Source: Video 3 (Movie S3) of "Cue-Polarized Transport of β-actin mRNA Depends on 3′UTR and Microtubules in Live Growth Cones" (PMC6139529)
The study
The authors put fluorescent, in vitro-made β-actin mRNA into Xenopus laevis embryonic eyes by electroporation, culture the eyes, and film the mRNA in retinal ganglion cell axons by spinning-disc confocal microscopy. They ask how the mRNA moves, what part the cytoskeleton plays, and how the guidance cue Netrin-1 affects it.

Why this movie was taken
It belongs to the drug tests on axon shafts, here with nocodazole (0.67 µM), which depolymerizes microtubules. Single greyscale panel; bright spots are granules of labelled mRNA (the dye, probably Cy3, is not stated for this movie). The printed clock runs from 0 to about 46 min 30 s. When the drug was added on this clock, which end of the axon is nearer the growth cone, and the scale are not given.

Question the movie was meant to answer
Does the movement of β-actin mRNA granules along the axon change during nocodazole treatment, and if so, how and when?

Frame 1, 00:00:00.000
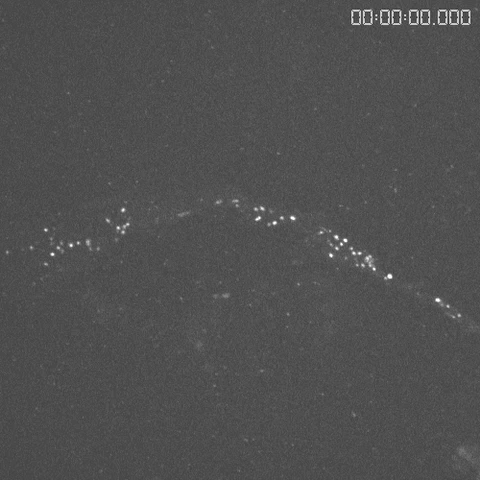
Retinal ganglion cell axons export β-actin mRNA far from the cell body, packaging it with RNA-binding proteins into granules, so that actin can be made locally when the growth cone meets a guidance cue. In neurons generally, kinesins and dynein haul such granules both ways along the axon's microtubules, with long pauses between runs; short-range jitter can come from diffusion or actin-based tethering. Nocodazole probes this division of labour: as microtubules depolymerize, long directed runs should fail, while granules not dependent on them may persist or jiggle in place.

At the start of the clock, the axon shaft is well stocked with labelled mRNA, seen as dozens of discrete granules marking an arched path. The granules are unevenly distributed, crowding in a few stretches, with sparse lengths between. These clusters may be sites where granules dock or pause, or wider varicosities. In places granules lie side by side across a broad band, so the shaft may widen there or several axons may run together. A few elongated signals near the top of the arch could be granules moving during the exposure, or neighbours not resolved. One frame cannot show motion, and whether the drug is already present is unknown, so this is a starting distribution rather than a confirmed untreated baseline.

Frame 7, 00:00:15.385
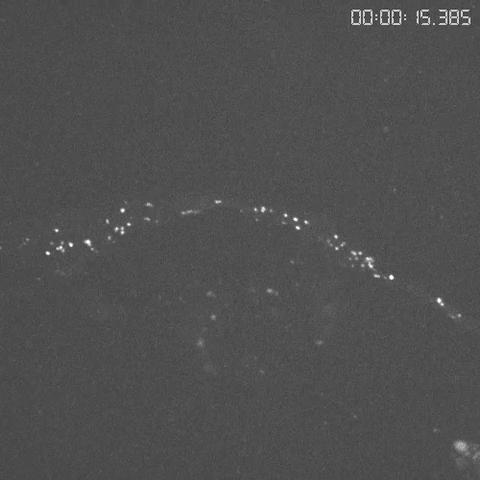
The axon is still carrying mRNA both ways along its shaft, so some directed transport is working in these first 15 seconds. One elongated granule, probably leaving the top of the arch, runs steadily into the sparsely stocked stretch toward the nearer granule cluster. Another, probably from the densest cluster, moves the opposite way and ends beside the large bright granule beyond it. A third appears to leave that dense cluster toward the top, pausing before moving on.

Sustained one-way runs within seconds are hard to explain by diffusion and fit kinesin- and dynein-driven travel on microtubules. If nocodazole is already present, enough track probably remains for these runs. Most granules, including the large bright one, barely shift, so the clusters probably combine docked granules with movers that stop and restart. An elongated signal beside the top holds its place throughout, making motion blur unlikely for that one.

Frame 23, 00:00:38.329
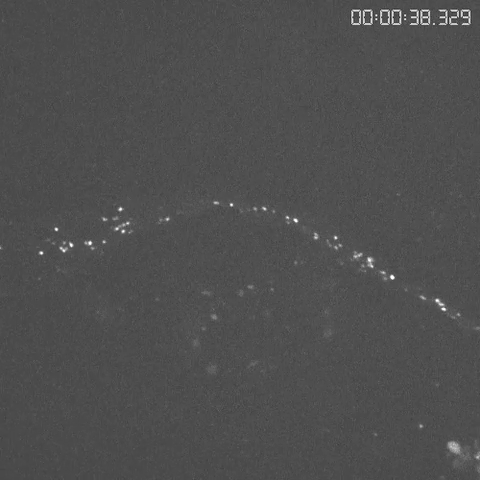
Both directions of transport are still working at 38 seconds, and individual granules visibly switch between running and stalling. The long signal that had held its place beside the top now creeps toward the near-slope cluster and stalls short of it. A granule leaving the near-slope side runs the opposite way: it slips past that creeping signal by 22 seconds, passes the granule held at the top about ten seconds later, then barely advances. Neither a creeping nor a stationary granule blocks the shaft.

On the far slope, one granule creeps for most of the interval toward the dense cluster. Its slower pace could reflect brief, repeated motor attachments, or a tug between opposing motors. From the axon's far end another granule runs back toward the top within six seconds and joins the pair beyond the large bright granule, so the far slope also carries mRNA both ways. New granules also appear in the formerly sparse stretch between them, but their source is uncertain. Such runs probably need intact microtubules, so no loss of track is evident yet. Stalls this short also occur in untreated axons and cannot be credited to nocodazole.

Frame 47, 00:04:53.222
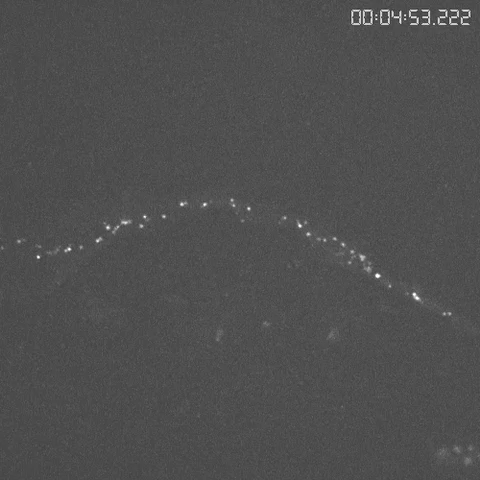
The axon keeps moving mRNA both ways through the first minute. The long signal that had stalled on the near slope starts again and reaches its cluster by about 50 seconds, so that stall was a pause. Beyond the large bright granule, a bright pair sets off outward at about 50 seconds, while the granule held at the top barely shifts: moving and docked mRNA coexist. Some 8% of the brighter granules hop by about a granule's width or more in under a second, so fast movement is common.

A card naming 600 nM nocodazole then fills the recording gap, so the drug most likely went in after 1:04, making the first minute an untreated baseline. At 4:53 the axon is probably already in drug, though for less than four minutes. Granules are now spaced through the formerly sparse stretch beside the top, and both main clusters look looser. Transport during part of the gap is a likely cause, but axon movement or a focus change could contribute: the broad band of granules has narrowed, and material outside the axon has dimmed. A single frame cannot show whether transport continues, so the new distribution is not yet evidence of a drug effect.

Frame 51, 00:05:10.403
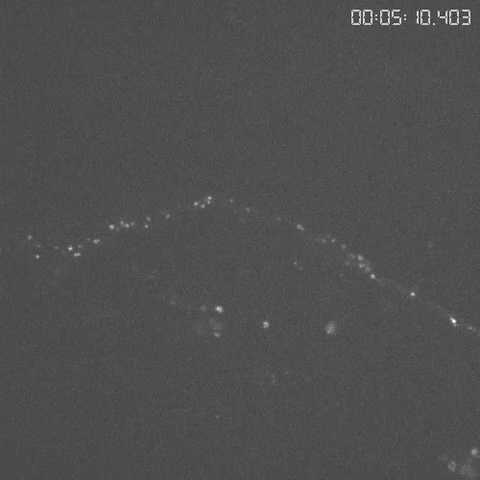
The axon probably still relocates some mRNA granules, but the evidence is weaker here because about 13 unrecorded seconds fall within this interval. One of the two paired bright granules beyond the dense far-slope cluster seems to leave its partner and reappear farther from the top of the arch. That would fit a motor-driven run, although brightening of the faint pair already there is possible. Beside the top, spaced granules now sit close together, as if mRNA has gathered there, while two neighbours keep their places. Over the last three seconds most granules hold position, too short a time to call transport stopped.

The far-slope granules fade as material outside the axon sharpens, which points to a focus shift rather than mRNA being lost or degraded. This strengthens the earlier suspicion that focus helped reshape the clusters. The dimming of the large bright granule therefore cannot be read as departure, and nothing here yet shows that nocodazole has removed the tracks.

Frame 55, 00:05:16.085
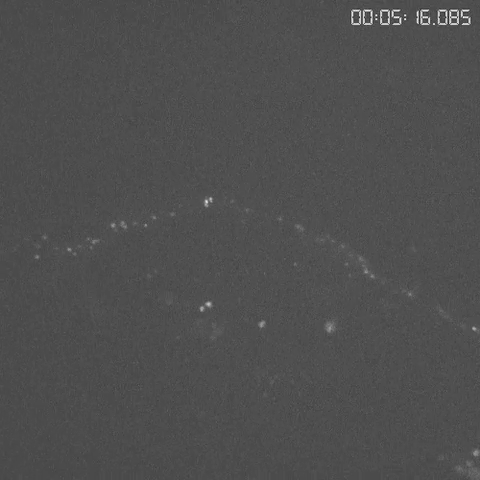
The axon is still moving some mRNA by directed transport: several granules advance while their neighbours stay put, which argues against drift of the whole axon. The leading signal near the end of the near slope shifts steadily toward the top of the arch, past a stationary granule. Two of the spaced granules beside the top close on the pair that keeps its place, quickly at first and then more slowly, so that gathering is partly active convergence.

On the far slope, the bright granule that had probably left its partner holds still for about a second. It then gives way to elongated signal farther out, and a brighter spot ends near the faint pair. A resumed run fits best and supports the earlier motor-driven reading, although its identity is not certain.

All these shifts point the same way along the shaft, probably reflecting one motor type on surviving microtubules, but the sample is small. Further far-slope fading probably still includes focus change, so no nocodazole effect is evident.

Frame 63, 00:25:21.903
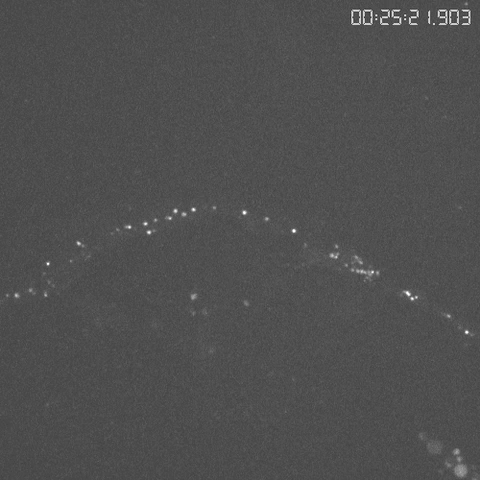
By about 25 minutes in nocodazole, the axon still holds many discrete mRNA granules, so the drug has neither emptied the shaft nor dispersed its granules. A card labels this segment as 25 minutes after nocodazole, the same as the clock reading. Since the drug's own card came only after 1:04, the label is probably rounded and the true exposure slightly shorter. The runs near five minutes were then made in fresh drug.

The gathered group at the top has given way to separate granules, while the dense far-slope cluster and the group beyond it occupy nearly the same places. That persistence supports docking sites or varicosities, though individual granules may have exchanged. The near slope has bent into a new path relative to the far slope, so the axon itself has moved, perhaps through altered tension or weakened microtubule support. Sharper, brighter granules probably reflect focus, not added mRNA. Whether transport has slowed cannot be judged from one frame after 20 unrecorded minutes.

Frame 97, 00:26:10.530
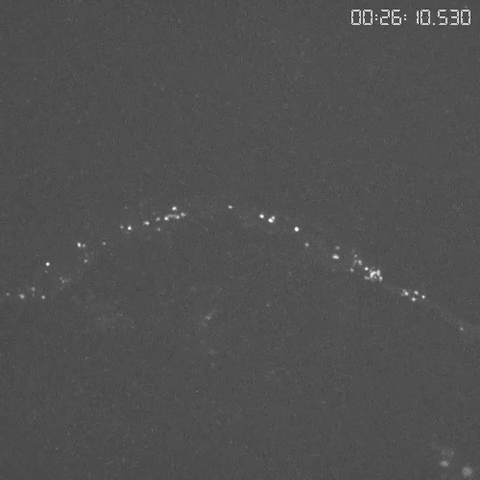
After 25 minutes in nocodazole, the axon still carries some mRNA by directed transport, but quick movement has become rare. A bright granule leaves the group beside the top and closes on a dimmer neighbour, and the two wait together for about ten seconds. Both then set off at about 25:45. The dimmer one parks again after a few seconds, while the bright one pauses, then runs on alone, fastest in the last several seconds. Ahead of them another granule advances, steps back slightly, then catches up with the next one along the far slope. The bright granule beyond and most near-slope granules barely shift, so whole-axon drift or stretching cannot explain these moves.

Only about 2% of the brighter granules hop a granule's width or more in under a second, against 7-8% in the first minute. That is what loss of track would do, although time under illumination is not controlled for. The remaining runs may use drug-resistant microtubule: in cultured rodent axons about half the microtubule mass survives 30 minutes of nocodazole (PMC4837332). The dense far-slope cluster tightens, perhaps by local rearrangement at a docking site, though refocusing contributes.

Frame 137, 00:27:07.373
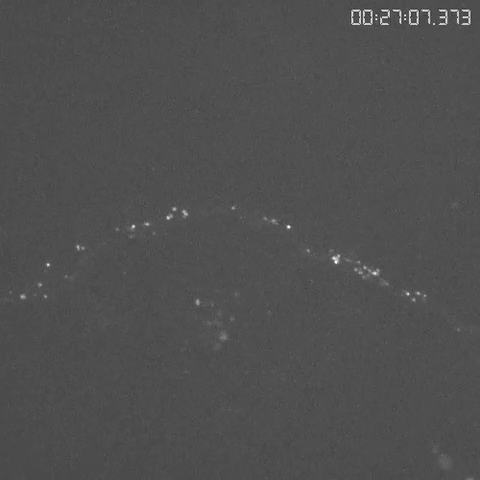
Directed mRNA transport persists at 27 minutes in nocodazole, and the granules now share stops along the shaft. Two bright granules on the far slope close on the bright granule ahead within about 20 seconds. Two granules from this trio then run on in succession, past a faint one that keeps its place, and stop beside the granule outside the dense cluster. One stays behind, hardly moving; which one is unclear, since their signals merged. A granule that follows the pair initially also halts, and a fainter one later creeps from the top toward it.

Repeated runs in the same direction, between stationary neighbours, probably reflect motors on surviving microtubules. The shared stops could be docking sites, or places where tracks end or break; the movie cannot distinguish them. The second granule's restart shows that such a stop is not necessarily a dead end. The dense cluster loosens again, so its earlier tightening was not lasting; local shuffling and focus remain possible. Near-slope granules mostly jiggle in place.

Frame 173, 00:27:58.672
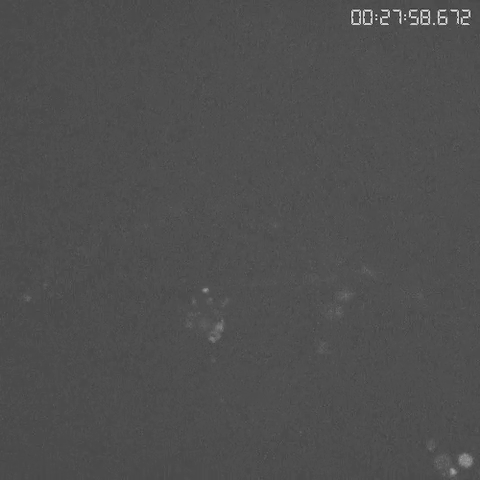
After almost 28 minutes in nocodazole, the axon still moves some mRNA, and its granules can leave shared stops. One granule creeps from the group beside the top of the arch for about 25 seconds, while another passes the granule held at the top. Slow, sustained one-way travel probably reflects motors on surviving track, with frequent detachment or obstacles.

The brightest far-slope granule steps back toward the top and joins one behind it within about six seconds, drawn out along the shaft midway, then holds still. That is a true backward run, so transport toward the near slope also survives the drug. From about 27:33 a granule leaves this new pair and runs outward to a faint neighbour in about ten seconds. The group that had gathered outside the dense cluster spreads within half a minute, one granule probably moving on toward that cluster. This favours temporary docking over broken track for at least some of them.

Finally nearly all the granules vanish together as off-axon material sharpens, so the focal plane has left the axon; this does not show mRNA loss or a transport block.

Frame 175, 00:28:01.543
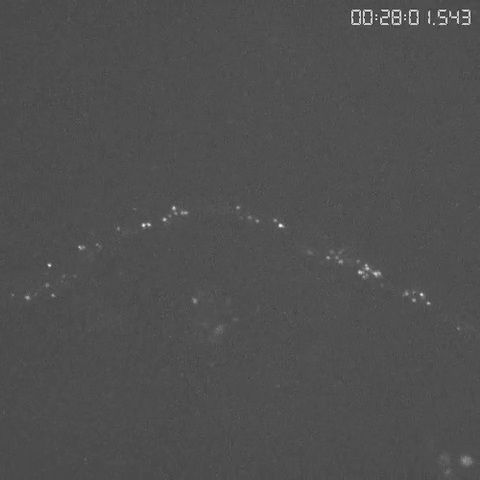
The axon has kept its mRNA granules: they return together all along the arch as off-axon material blurs, which confirms that the disappearance was a loss of focus and not mRNA release or decay. No motor or diffusive process could refill the whole shaft within about two seconds.

The mRNA is still concentrated in separate groups beside the top and along the far slope, with nearly empty stretches between. In the far-slope groups granules lie side by side across the shaft, which fits wider varicosities holding docked mRNA, although several axons running together remains possible. Nocodazole has therefore not spread the granules evenly by 28 minutes.

Over the last 0.8 seconds in focus, no granule visibly changes place. The creeping runs seen earlier would barely register in so short a time, so this is not evidence that transport has stopped.

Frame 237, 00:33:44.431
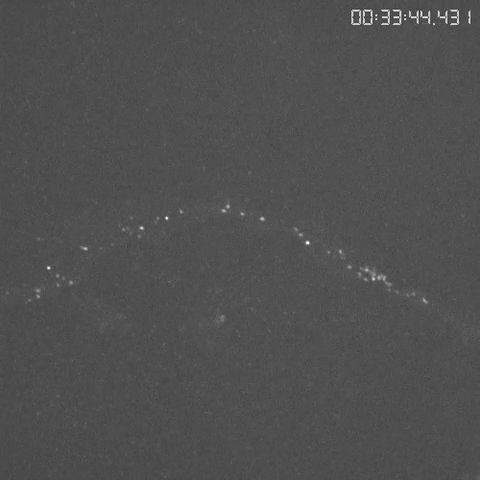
Past 28 minutes in nocodazole, the axon still moves mRNA in both directions. The brightest far-slope granule holds for about 14 seconds, advances away from the top of the arch, then stays put from 28:32 to 29:00. Meanwhile, the granule at the top creeps the opposite way for about 30 seconds and stalls. A granule probably leaving the near-slope group reaches it by 29:00, while mRNA beyond the dense cluster spreads outward. The top granule's slow retreat strengthens the case for backward transport; a single motor type no longer accounts for all the movement in drug. Kinesin and dynein are probably both still working on surviving microtubules.

After an unrecorded gap of more than four minutes, two granules lie where those two met, so this may be a lasting docking site. The near-slope group has thinned, and more granules lie just past the dense cluster. Transport probably contributed, but fading at the far end could be defocus. One near-slope granule keeps its place, so docked mRNA persists too.

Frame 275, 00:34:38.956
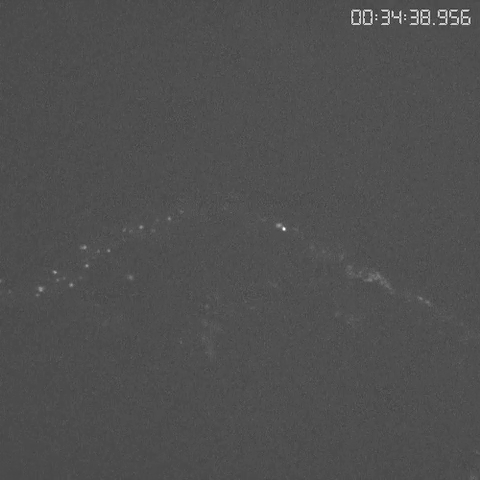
After more than 34 minutes in nocodazole, the axon still carries some mRNA both ways, and opposing movers meet on the upper far slope. Two granules beside the top, one probably from the pair docked there, run down the far slope in the first 20 seconds and close on a granule that has just moved ahead. The two then slip back a little toward the top until about 34:24, before moving forward again. The other docked granule keeps its place, so this site holds some mRNA while releasing some.

Meanwhile, the brightest far-slope granule creeps back toward the top, stalls until about 34:25, then runs faster for some ten seconds and ends beside the granule ahead. On the near slope two more granules climb toward the top, from about 33:52 and 33:57, past parked neighbours, each stalling within half a minute. Kinesin and dynein on surviving track would explain opposing moves over one stretch; whole-axon drift would not. Quick hops remain rare, at about 1% of the brighter granules.

Fading of the dense cluster is probably defocus, so it does not show loss of mRNA.

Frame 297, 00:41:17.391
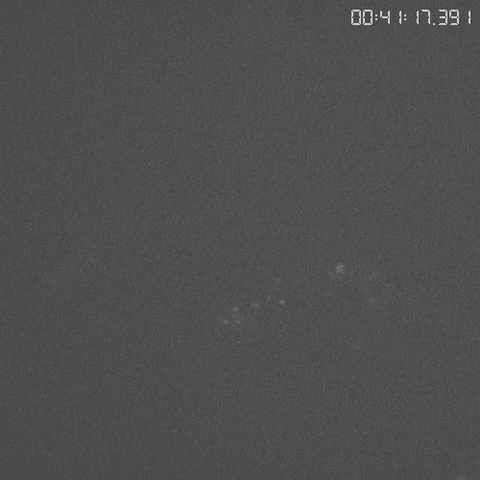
Almost 35 minutes into nocodazole, the axon still sends some mRNA down the far slope by directed transport. Between 34:38 and 34:55, one granule leaves the group on the upper far slope and runs toward the dense cluster, faster in the last several seconds, while another creeps across the top behind it. The brightest granule edges forward and then holds beside its partner, so whole-axon drift cannot explain these moves. Motors on surviving microtubules probably drive the movers, while the paired granules are docked or stalled.

After more than six unrecorded minutes, the axon at 41:11 still has separate granules and a dense cluster in nearly the same place, strengthening the case for a lasting docking site. The axon is dimmer throughout, partly from focus. Its brightest far-slope granule now sits nearer the top than the earlier one did; it may be that granule carried back, or another, and the gap prevents a decision.

By 41:17 the whole arch has disappeared while off-axon granules, perhaps in another axon, sharpen. As near 28 minutes, this is focus loss, not mRNA loss or evidence of late transport arrest.

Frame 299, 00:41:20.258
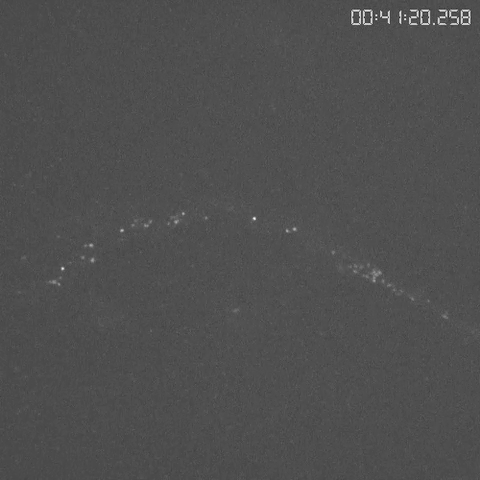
The axon has kept its mRNA granules past 41 minutes in nocodazole: they return along the whole arch within about two seconds while most off-axon material fades. This confirms the suspected focus loss, because neither motors nor diffusion could refill the shaft so fast.

Over the last 0.8 seconds in focus, granules keep their places on both slopes, including the bright one just past the top and the pair beyond it. Slow or paused granules would look the same over so short a time, so this does not show late transport arrest.

The dense far-slope cluster again holds granules side by side, while those beyond it lie nearly in single file. That contrast fits a varicosity holding docked mRNA, though overlapping axons remain possible. The bright granule near the top is where it was before the focus was lost and shines about twice as strongly as then, so its earlier dimness was also a focus effect.

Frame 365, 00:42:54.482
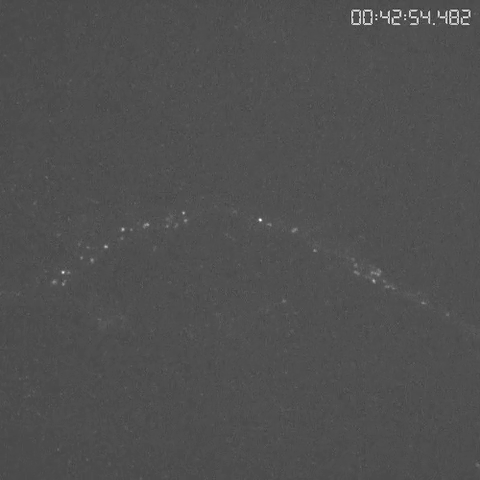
More than 41 minutes into nocodazole, the axon can still move mRNA fast. Between 41:37 and 41:51 a faint granule crosses from the top of the arch to the dense cluster's near edge, passing the parked bright granule and the pair beyond it, at about three granule widths a second. That matches the quicker runs of the first minute, so at least one long stretch of track is still usable. In Xenopus retinal axons without the drug, fainter granules also tend to be faster (PMC6333918).

Most movement is slower and heads the same way. One near-slope granule jumps toward the top between 41:43 and 41:51, then stays almost still for a minute. From about 42:08, two dim granules leave the region beside the top, cross the sparse stretch in roughly 30 seconds and slip past the brightest granule. One goes on to the next granule by 42:53; the other stalls. The bright one shifts only slightly, so a docked granule does not block the shaft. Farther down, one of the paired granules moves ahead by 41:51, then stalls, and another runs outward beyond the dense cluster. Most neighbours keep their places, ruling out whole-axon drift, and the dense cluster persists as mostly docked mRNA.

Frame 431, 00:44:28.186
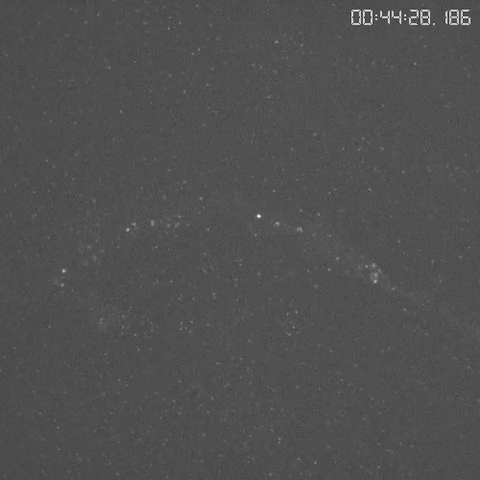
Past 44 minutes in nocodazole, the axon still supports directed mRNA transport over the top of the arch, and one run even speeds up. A granule leaves its partner, which keeps its place in the group beside the top. It creeps for about 45 seconds, crosses the sparse stretch progressively faster, reaches the brightest granule at about 44:17 and emerges on its far side by 44:22. By 44:28 it stands clear beyond it, so it has passed rather than merged. Like the earlier crossers, it shows that a parked granule does not block the track. The slow start could reflect brief motor attachments, or tethering before release.

Farther on, the crosser that had stalled beyond the brightest granule restarts at about 43:11 and reaches the next granule by 43:28, so that stall too was a pause. On the near slope, a granule runs up within 16 seconds and stops against a bright neighbour, and the pair stays put for most of the last minute. The brightest granule and dense cluster hold their places, as docked mRNA would.

Granules toward the axon's lower end fade as off-axon material sharpens, so this is probably defocus and cannot show mRNA loss or late arrest.

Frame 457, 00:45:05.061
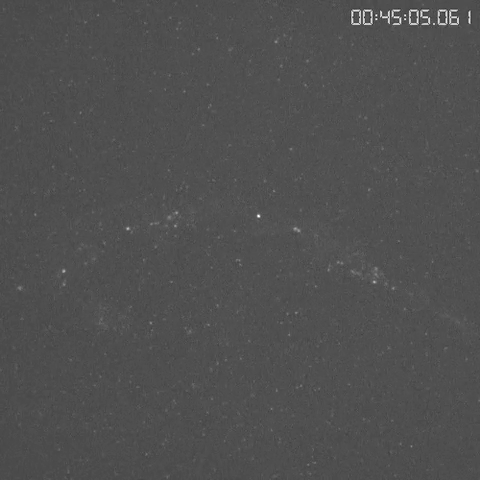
More than 44 minutes into nocodazole, the axon still runs mRNA from the top of the arch down the far slope, at two very different paces. The granule that has just passed the brightest one slows to a creep and takes the whole 37 seconds to come almost against the next granule, which holds still. A fainter granule, probably released from that next signal, appears ahead of it by 44:47 and runs quickly down the slope. It seems to pass a nearly stationary granule by 44:55, then is lost among scattered granules at the dense cluster's near edge. A fast runner and a creeper on one stretch argue against uniform track loss; they may differ in the number of engaged motors, in tethering, or in load, since fainter granules also move faster in untreated retinal axons (PMC6333918).

The brightest granule has not moved. On the near slope, one of the paired granules moves on toward the group at the top by about 44:37 while its partner stays, so that stall too was temporary.

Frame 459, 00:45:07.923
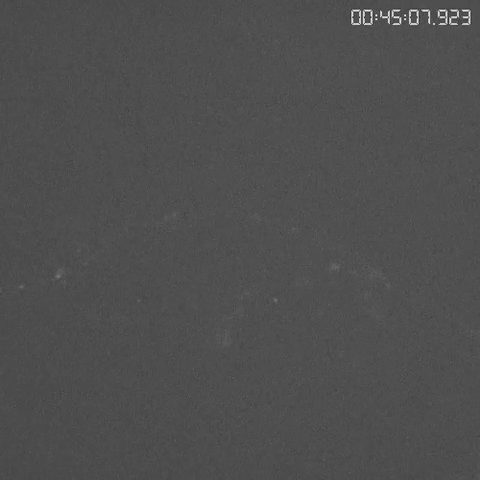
The axon's mRNA has probably not moved or been lost here; the focal plane sweeps through the shaft in under three seconds. By 45:07.1 the fine off-axon specks have vanished together, while faint granules low on the near slope become distinct. mRNA was therefore still present on that stretch when it looked dim, and motors could hardly have filled so many positions in two seconds. The specks probably lie in one plane, perhaps as mRNA or debris stuck to the substrate, with parts of the axon above it.

The brightest granule and the group beside the top keep their places during this first shift, as docked or slow granules would. Less than a second later most of the arch fades too, with the lower near slope staying most visible. That uneven fading suggests the axon is tilted in depth, so unequal brightness along it cannot be read as unequal mRNA supply. Nothing in this interval bears on whether transport has slowed in nocodazole.

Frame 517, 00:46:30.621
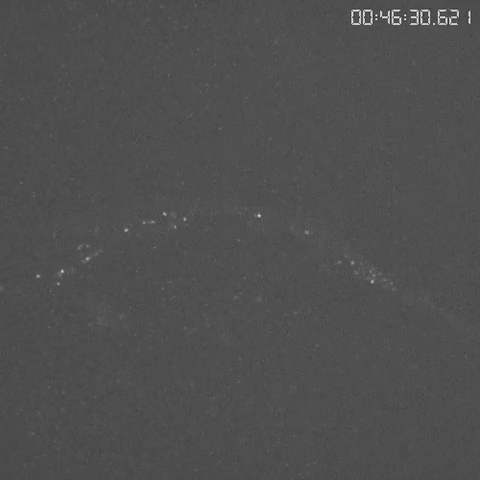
Directed mRNA transport continues to the end of the clock, past 46 minutes, with several granules moving the same way over the arch. The arch is back in focus by about 45:13 with its granules in place, confirming focus loss rather than mRNA loss. On the near slope, one granule climbs to the bright one by 45:33. One of the two runs ahead between 45:50 and 46:01, slips back a little, then advances again by 46:24. A follower from farther down the axon advances and stalls short of the stop they left. Temporary stops along usable track would explain this relay.

From about 45:40 a faint granule leaves the group beside the top, crosses the sparse stretch and halts against the brightest granule by 46:15. On the far slope, one granule leaves the position where the creeper had nearly touched its neighbour and travels to the dense cluster's near edge in about 40 seconds, leaving one behind. The brightest granule and the cluster stay put, so whole-axon drift cannot explain the runs.

Nocodazole thus leaves some probably microtubule-based transport. Quick hops stay at about 1% of the brighter granules, far below the first minute's 7-8%, but only a vehicle control could assign that drop to the drug.

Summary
Retinal ganglion cell axons package β-actin mRNA into granules, which motors are known to haul along microtubules between long pauses. In this axon, granules ran both ways among parked neighbours during the first minute (0:00-1:04). A card naming 600 nM nocodazole fills the following gap, so that minute is most likely an untreated baseline. At about five minutes, early in the drug, several granules still advanced toward or along the far slope.

From 25 to 29 minutes, the axon moved granules mostly in creeps, short runs and stalls, with some backward runs. At 34 minutes, opposing movers met on the far slope. Between 41 and 46:30, most clear movers crossed the top or descended the far slope, several slipping past parked granules; one faint granule crossed at the pace of the first minute's quicker runs (41:37-41:51). Surviving microtubules probably supported these runs. The dense far-slope cluster stayed near one place, suggesting docked mRNA. Disappearances near 28, 41 and 45 minutes were focus losses, since granules returned within seconds.

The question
Yes, in part: quick movement becomes rarer but is not abolished. In the first minute about 7% of the brighter granules hopped a granule's width or more in 0.8 seconds. The share is about 2% at 25-29 minutes and about 1% at 33-35 and 41-46 minutes; at five minutes too few granules were sharp to tell (3 of 53). The drop holds for the brightest and for isolated granules, so dimming or crowding alone does not explain it. Slower travel changed less: about 18% of ten-second track segments moved appreciably at first, then 11%, 17% and 11%. The change arose before 25 minutes, but its onset falls within unrecorded time. Directed runs past stationary neighbours continue to the end. This is one axon, so time under illumination, focus and the drug cannot be separated without vehicle-treated axons. Persistence is plausible at this dose: in cultured rodent axons about half the microtubule mass survived 30 minutes of nocodazole (PMC4837332).

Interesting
First, the dense far-slope cluster persists while individual granules arrive or leave nearby. It could be a varicosity or a local mRNA store. In Xenopus retinal axons, endosomes carrying RNA granules dock on mitochondria and are sites of translation (PMC6333918), so mitochondria may lie here. Persistence is fairly certain; its function is a guess. Membrane, mitochondrial and nascent-protein labels, plus photobleaching, would test structure, translation and granule exchange.

Second, quick hops seem to fall more than slow creeping does. Fast runs may need long, continuous track while creeping can use short remnants or tethers; fast granules also tend to be faint, so bleaching could hide some. Confidence is moderate. Imaging microtubules with the mRNA, counting hops against vehicle, and washing the drug out would test this. Outward moves outnumber backward ones both before drug and in it, so no change of direction is shown.

Third, successive granules stop at shared positions and later restart, while others pass through. These could be track ends, breaks or docking sites. Synaptic vesicle precursors in worm axons pause at microtubule ends without any drug (PMC7873188), so shared stops need not be drug damage. Shared stopping is moderately certain, its cause unknown. Dual imaging of mRNA with microtubules, and actin disruption, could separate these possibilities.

